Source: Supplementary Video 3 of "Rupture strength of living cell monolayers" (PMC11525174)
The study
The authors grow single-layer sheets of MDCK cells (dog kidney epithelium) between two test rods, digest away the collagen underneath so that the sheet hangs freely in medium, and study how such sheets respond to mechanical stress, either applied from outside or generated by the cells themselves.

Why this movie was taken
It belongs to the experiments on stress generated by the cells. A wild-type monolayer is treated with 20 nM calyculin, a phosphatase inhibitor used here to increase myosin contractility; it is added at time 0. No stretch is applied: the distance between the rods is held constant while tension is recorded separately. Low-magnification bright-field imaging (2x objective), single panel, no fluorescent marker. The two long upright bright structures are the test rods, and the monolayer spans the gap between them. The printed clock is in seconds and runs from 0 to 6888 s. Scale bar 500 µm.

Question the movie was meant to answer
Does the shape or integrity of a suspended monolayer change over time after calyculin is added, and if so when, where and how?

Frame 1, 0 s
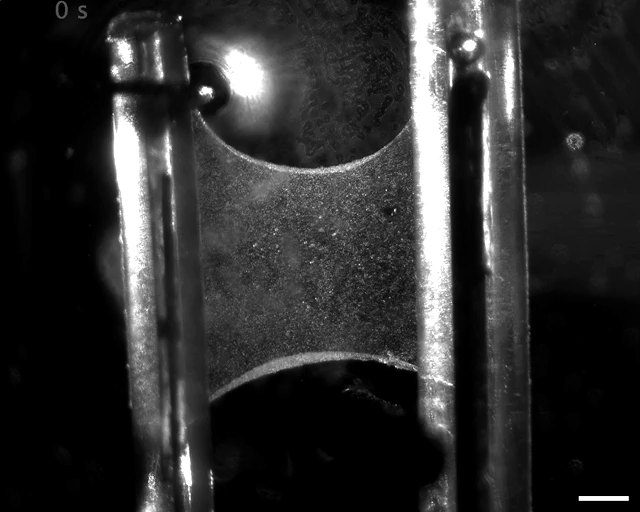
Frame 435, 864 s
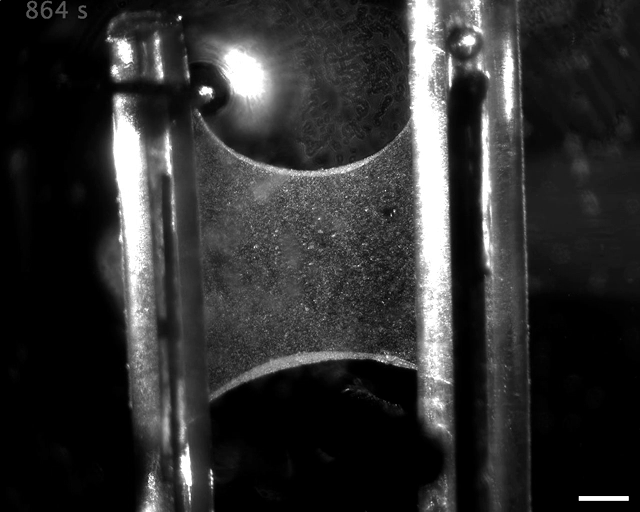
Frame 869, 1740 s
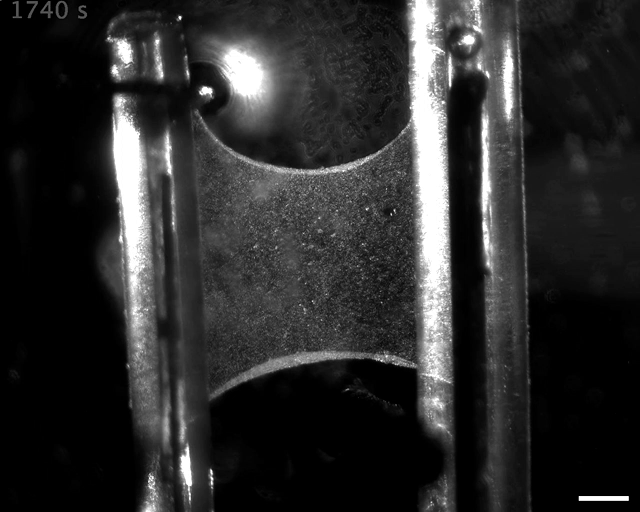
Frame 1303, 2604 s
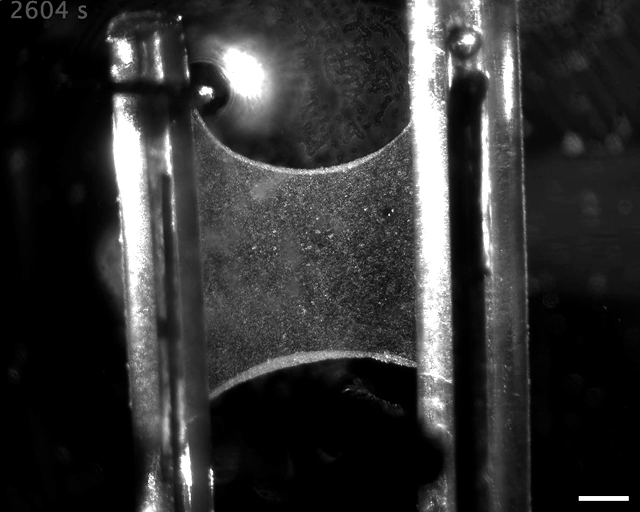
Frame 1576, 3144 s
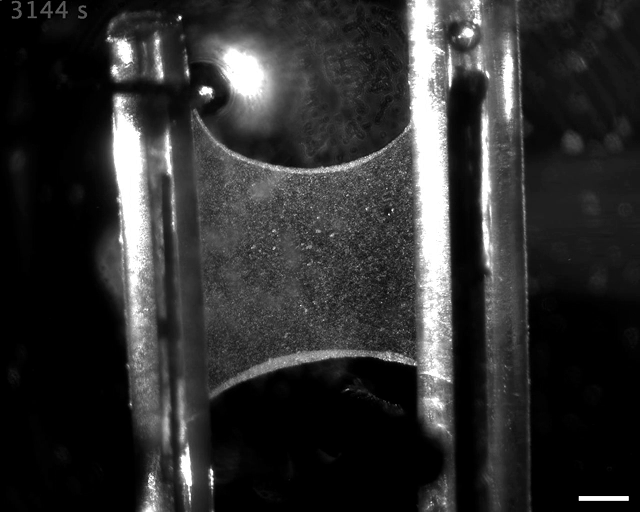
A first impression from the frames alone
The region that later fractures already looks darker at time 0. Seen in frames: the right part of the sheet, especially lower right, is darker and more coarsely textured from the first frame. The largest hole opens there at about 5220-5316 s, while the brighter left part survives. Inference: lower scattering may mark thinner, sparser or more stretched cells, so the weak band may have existed before the drug. This offers a cause for the choice of side that the notes left open. Uneven illumination is a real alternative.

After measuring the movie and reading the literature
Dark side before rupture is no clear warning
The side of the hanging cell sheet that later tears is darker from the start, but 3 of 4 other sheets filmed the same way are also darker there, including one that did not tear in the frames viewed, so lighting and a weak band cannot be told apart; one small dark flaw seen at time 0 became the first of four holes.

When calyculin makes this suspended MDCK sheet contract, it tears beside the right-hand rod. The first reader saw that this side was already dark and asked whether it was weak beforehand. The deciding tests, a flat field, turning the device, a thickness map and replicate calyculin-only movies, are not available, so cause stays open.

The darkness is seen. Brightness falls from about 65 mid-sheet to 36-45 near the right rod, and the fatal void opens in the darkest few per cent of the t0 image. The final frame, without the sheet, shows haze behind left and top and near black at lower right. Subtracting it flattens the strip from top to bottom, so 'especially lower right' is largely background, but leaves the side-to-side contrast almost intact. The coarser look at right is, I infer, lower contrast at left.

The same margin is dim in 3 of 4 other sheets (4 of 5 movies), at 0.60-0.85 of centre against 0.64 here. One of these, blebbistatin-treated, stays whole in the frames viewed. A dim right margin is thus common in this set-up. Yet some results favour the first reader: the unruptured sheet is less dim (0.75-0.80), and of four ruptured sheets the two dimmest first opened near the right rod while the two less dim failed elsewhere. That is four sheets under mixed treatment, scored by eye. I put mainly lighting at 55% and a real weak strip at 35%.

Before the voids open, mid-sheet tissue slides about 10 px (100 um) left, while tissue beside the left rod and the right rod edge each move about 1 px. The rod-side strip therefore lengthened, or tissue was drawn off the rod. All four voids lie in one column there. That stretch caused them is inferred.

The strongest isolated dark spot at t0 fades, then becomes the first hole at about frames 2233-2263 in the same tissue. This is one flaw and one of four voids; the fatal void began about 0.75 mm away and later.

The paper shows this sheet in Fig. 2f and plots its width in Extended Data Fig. 3j; in the passages read it does not comment on the dark side and says rupture location was unpredictable. A modelling paper links holes to local stretching. Searches found no test of initial brightness as predictor. What is new is small: one flaw preceding one hole.

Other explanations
(a) Thinner, sparser or pre-stretched cells near the right rod at t0, a weak band: about 35%. For: contrast survives background subtraction; all four voids lie in that strip; the two dimmest of 4 ruptured sheets opened at right; the strip lengthens. Against: similar dimness in 1 unruptured sheet (blebbistatin, so contractility was blocked and this is a weak control); no thickness data. (a) and lighting can both be true in part.
(b) A local pre-existing flaw seeds the first small hole: about 75% for that hole (1 of 4 voids). Against it as cause of the final fracture: the fatal void starts about 75 px (0.75 mm) away; the local score there is contaminated by rod glare, so no flaw there was shown or excluded.
(c) Chance: with two sides, n=1 agreement has a prior of about one half; not excluded.
(d) Uneven attachment or peeling at the right rod: about 35% as contributor; the upper right corner retracts in the supplied frames. Not separable here from strip stretch.

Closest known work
Nearest opened: PMC11525174, the source: same sheet and rupture; calls rupture location unpredictable; does not examine t0 appearance. Left as new: only the single flaw that precedes the first hole, and the leftward slide before voids, each in 1 sheet. PMC13469578 (opened, passages): model in which local stretching at nematic defect pairs triggers holes, citing MDCK experiments on soft substrates; same idea of a locatable precursor, but motile sheets on substrate and no brightness or flaw test. PMC11525953 (abstract opening only, not opened): local microstructure and fracture location in a colloid monolayer. Five searches found no test of initial brightness as predictor in suspended epithelia.

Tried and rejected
Background haze as the cause of the side-to-side contrast: rejected, contrast survives subtraction. Background as cause of the up-down gradient in the strip: supported. Texture as a sign of coarser cells: not supported, contrast is lower at left, though the gradient is particular to this movie. Random-box score for a flaw at the main void (2% of boxes as high): discarded, surround includes saturated rod glare at x>=404. Progressive darkening: not seen. Two tracking runs gave different shifts (10-15 px; about 10 px), so local strains are not quoted. Tracking control: left rod drift 0.05 px or less, right rod about 1 px; moving flaw recovered. Crack side v dimness across 4 ruptured sheets runs in favour of the finding but is n=4, by eye, mixed treatments.

